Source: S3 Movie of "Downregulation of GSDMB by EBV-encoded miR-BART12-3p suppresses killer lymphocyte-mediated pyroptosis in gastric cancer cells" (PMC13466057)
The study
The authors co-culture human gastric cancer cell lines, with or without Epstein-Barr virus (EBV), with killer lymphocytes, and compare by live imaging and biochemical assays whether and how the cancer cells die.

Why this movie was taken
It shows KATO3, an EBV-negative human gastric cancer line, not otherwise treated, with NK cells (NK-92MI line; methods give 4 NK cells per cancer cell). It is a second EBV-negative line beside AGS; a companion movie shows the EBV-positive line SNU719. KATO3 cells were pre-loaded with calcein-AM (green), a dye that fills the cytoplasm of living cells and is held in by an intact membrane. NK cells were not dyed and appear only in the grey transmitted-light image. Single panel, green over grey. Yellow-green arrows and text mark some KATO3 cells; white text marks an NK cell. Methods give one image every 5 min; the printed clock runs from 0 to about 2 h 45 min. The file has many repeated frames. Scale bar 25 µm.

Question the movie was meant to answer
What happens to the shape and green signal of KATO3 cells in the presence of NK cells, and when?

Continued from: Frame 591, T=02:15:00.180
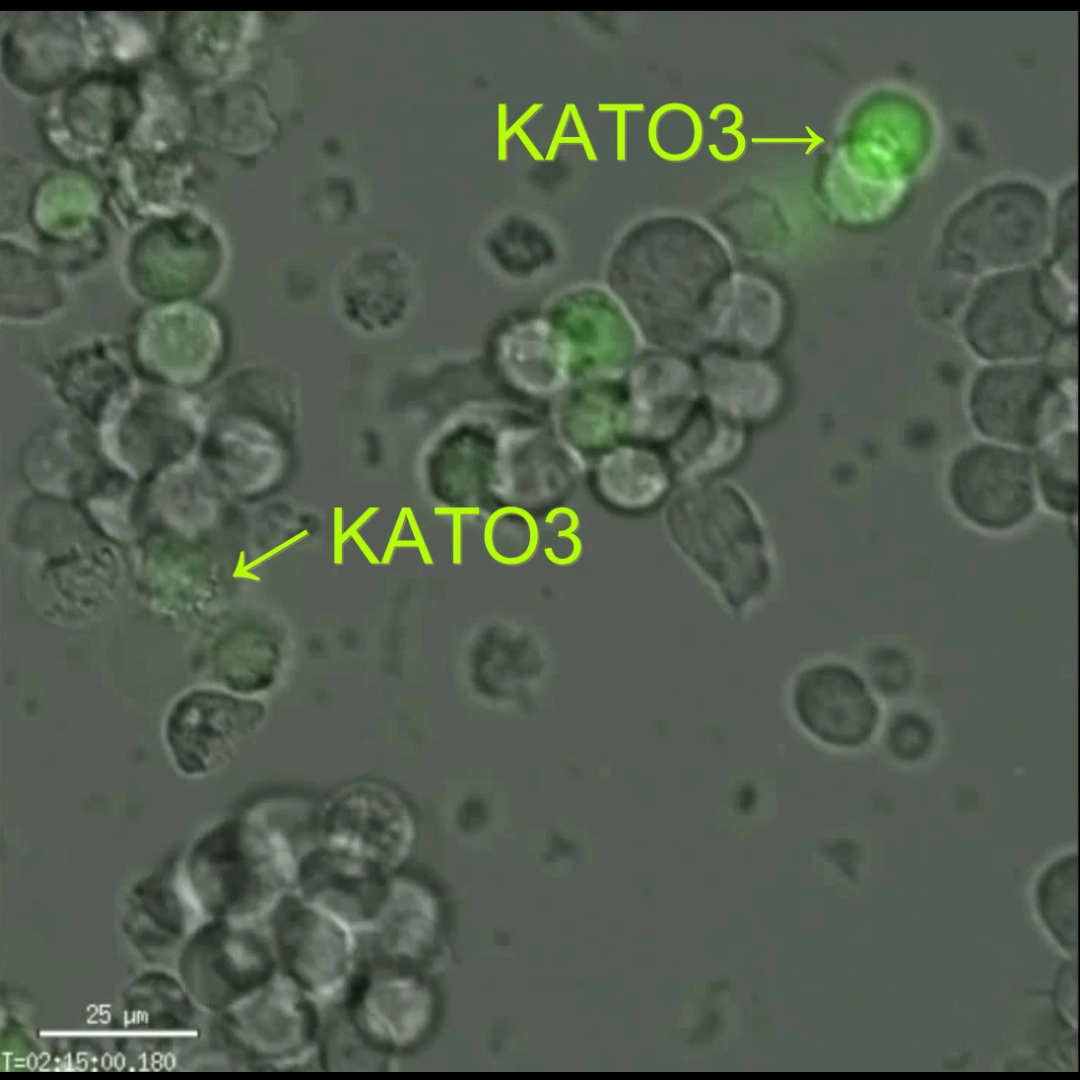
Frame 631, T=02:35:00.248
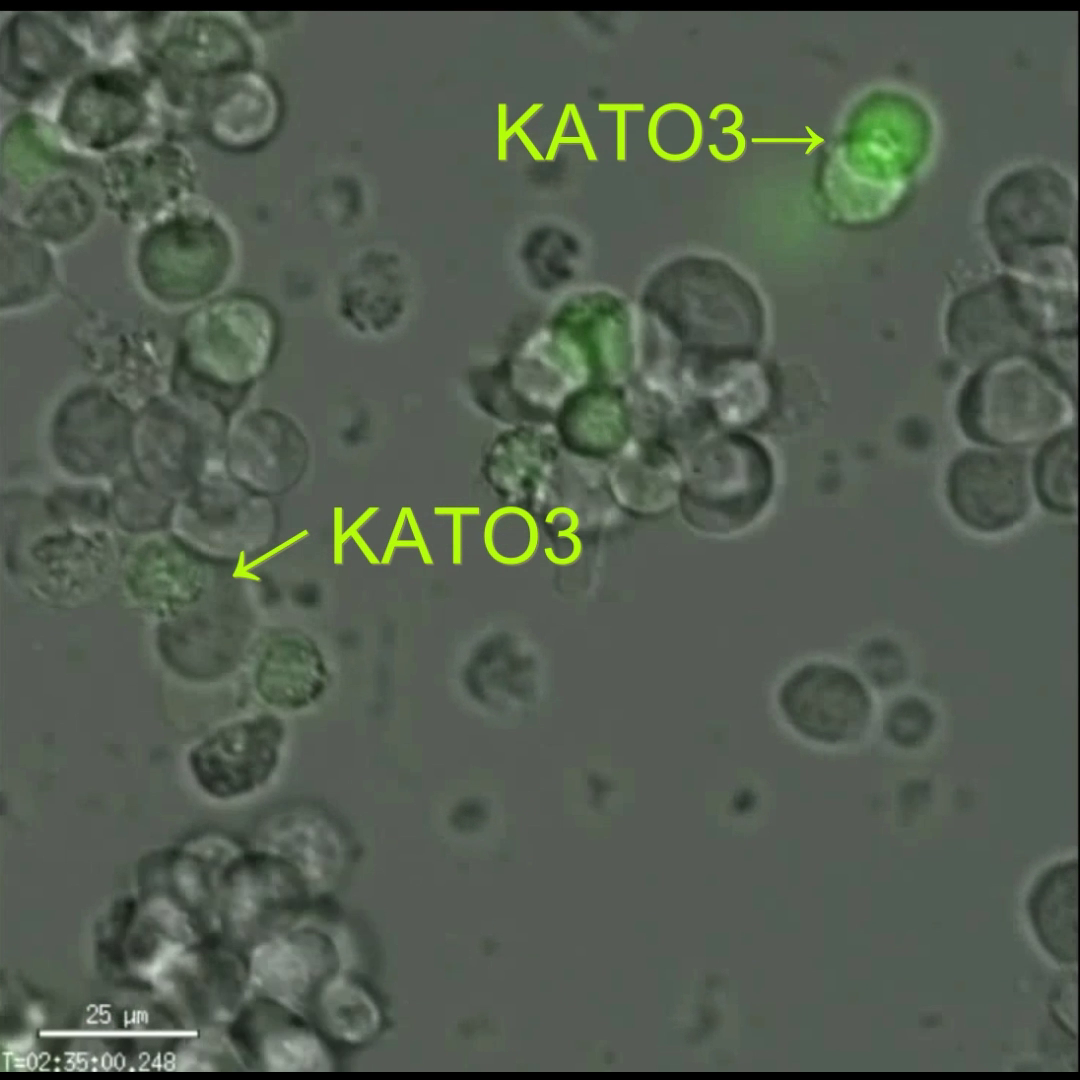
Another KATO3 cell in the central cluster is now probably losing its membrane barrier, ending the lull in visible killing. The cell at the cluster's lower left stays smooth-edged until 2 h 25 min, then turns ragged and speckled by 2 h 30 min. It does not clearly shrink, and its remaining calcein is punctate, as in the earlier remnants, so lytic permeabilisation fits better than condensation. Focus and overlap limit certainty. Its two KATO3 neighbours keep their dye while undyed cells, probably NK, round up and pack closer, so similar crowding still gives different outcomes.

An undyed cell about 15 µm across appears between the two arrowed remnants by 2 h 20 min, and they end up farther apart. It holds no clear calcein above its surroundings and has a dark, textured body unlike the lower remnant's clear balloon, so it is probably an NK cell that crawled in and pushed them apart.

The joined pair keeps its dye. Its lobe blurs but keeps calcein after the undyed cell leaves its tip, so sealed cytoplasm remains likely. Near the left edge, a small round KATO3 cell slips toward the margin of the view but still holds calcein, with a granular undyed cell beside it.

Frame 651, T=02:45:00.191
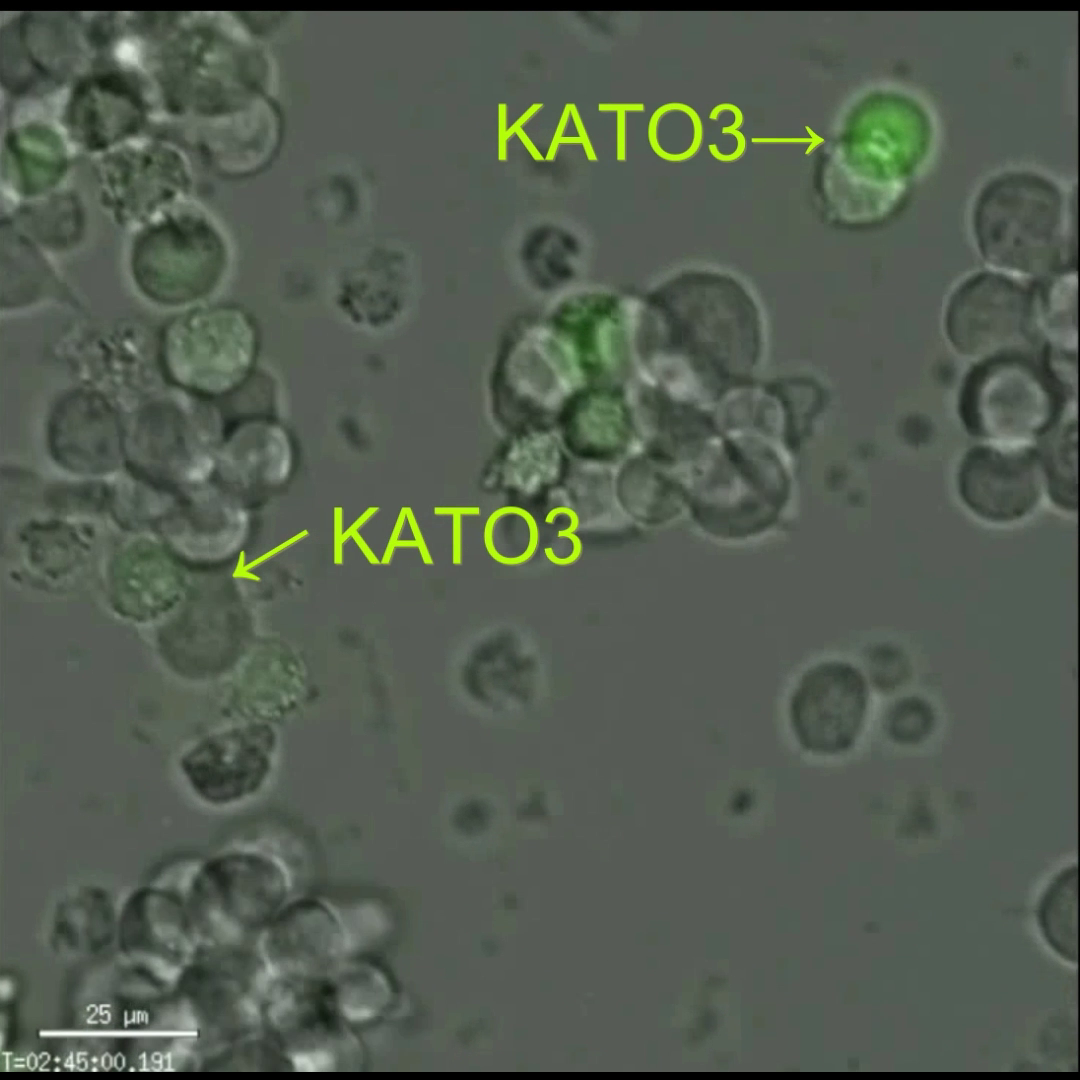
The joined KATO3 pair loses its long-lived lobe between 2 h 35 and 2 h 40 min, and the smaller body, from which the lobe extended, dims abruptly by about a third. The larger body does not change in that step. Rupture of the swollen bleb with partial leakage from the smaller cell is therefore likely, although losing the lobe's overlying blur explains some of the drop. The smaller body then holds its remaining dye to 2 h 45 min, so it may have resealed or leaked only briefly. This also suggests that the two bodies are separate cells.

In the central cluster, the newly failed cell has become paler and somewhat more compact, so late collapse may follow permeabilisation; its two KATO3 neighbours retain dye. One arrowed remnant turns fainter and more ragged by 2 h 45 min, probably slow breakdown. Toward the left, a pale KATO3 cell looks grainy again, as it did around 2 h 20 min, which suggests focus rather than injury.

Overall, death among KATO3 cells is asynchronous: lobes or balloons preceded dye loss in both arrowed cells that died and at the lower left corner, usually without early shrinkage of the body. Killing looks largely lytic, but its molecular route remains unresolved.

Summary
NK-92MI cells crawl, touch and release KATO3 targets; in other work, such contacts deliver perforin and granzymes. KATO3 calcein here separates shape change from membrane failure. The lower arrowed cell, pear-shaped at 5 min, formed a lobe by 15 min, dimmed sharply at 20 min and was a grainy, roughly full-sized ghost by 30 min. Its lobe emptied of dye but swelled from about 9 to 14 µm and stayed attached as a clear balloon. The upper cell pushed out a projection at 10 min, kept its dye for an hour, then lost more than half of it between 1 h 10 and 1 h 15 min. At the lower left corner, a calcein balloon beside a third cell swelled from about 12 to 19 µm between 1 h and 1 h 35 min, dimming as it grew, and vanished with most of that cell's visible signal by 1 h 45 min. Other probable failures came near the upper edge (40–55 min) and in the central cluster (about 1 h 25 and 2 h 30 min). The arrowed pair lost one lobe at about 1 h and another at about 2 h 40 min, the second with a partial drop in the smaller body; the larger body kept dye to the end. Survivors also fade gradually throughout, which fits calcein export or bleaching, so only abrupt drops or structural change count as lysis. Undyed cells, probably NK, meanwhile gathered into clumps.

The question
KATO3 cells beside NK cells lobe or balloon, then lose calcein without early shrinkage of the body, while others keep it. The 10–30 min frames show this for the lower arrowed cell, the 10 min, 1 h 10 and 1 h 15 min frames for the upper one, and 1 h to 1 h 45 min for the corner balloon. The answer is clear for these cells but partial for the population, because overlap, focus and movement obscure others. The companion AGS film shows similar, more numerous smooth balloons that swell and vanish; sampled frames of the SNU719 film show smaller, broken-up, dye-retaining clumps instead, a more apoptotic look. Without a no-NK control here, the movie cannot prove that NK cells caused the deaths. The look is lytic and resembles pyroptosis, but morphology alone cannot separate that from necroptosis, direct perforin damage or secondary necrosis. It also cannot show an EBV effect alone.

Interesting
1. Dead KATO3 cells carry emptied membrane balloons. The lower cell's disc can be followed from its dye-filled lobe and travels with the remnant. The pale oval beside the upper cell at 1 h 15 min may be another, since it holds faint calcein, but the later body between the remnants looks more like an NK cell. Confidence: high for the lower disc, low for the oval. NK granzyme A can cleave gasdermin B, and granzyme B or caspase-3 gasdermin E [PMC10154425], so either could open pores that drain dye and let water in. Test: membrane-label KATO3, dye NK cells differently, add propidium iodide, and compare gasdermin-B, gasdermin-E and MLKL knockouts.

2. The delay from visible protrusion to leakage ranged from about 15 to 65 min, with about 45–50 min for the corner balloon. Targets may differ in number of hits, membrane repair or gasdermin levels. Confidence: high for timing, low for cause. Test: image calcium, NK degranulation and caspase-3 per contact, with ESCRT-III repair blocked.

3. The joined pair lost two lobes yet kept dye, perhaps by sealing the necks, and adjacent central KATO3 cells had different fates under similar crowding. Confidence: moderate for fates, low for cause. Test: track dyed NK cells, then stain targets for repair proteins and NK ligands.

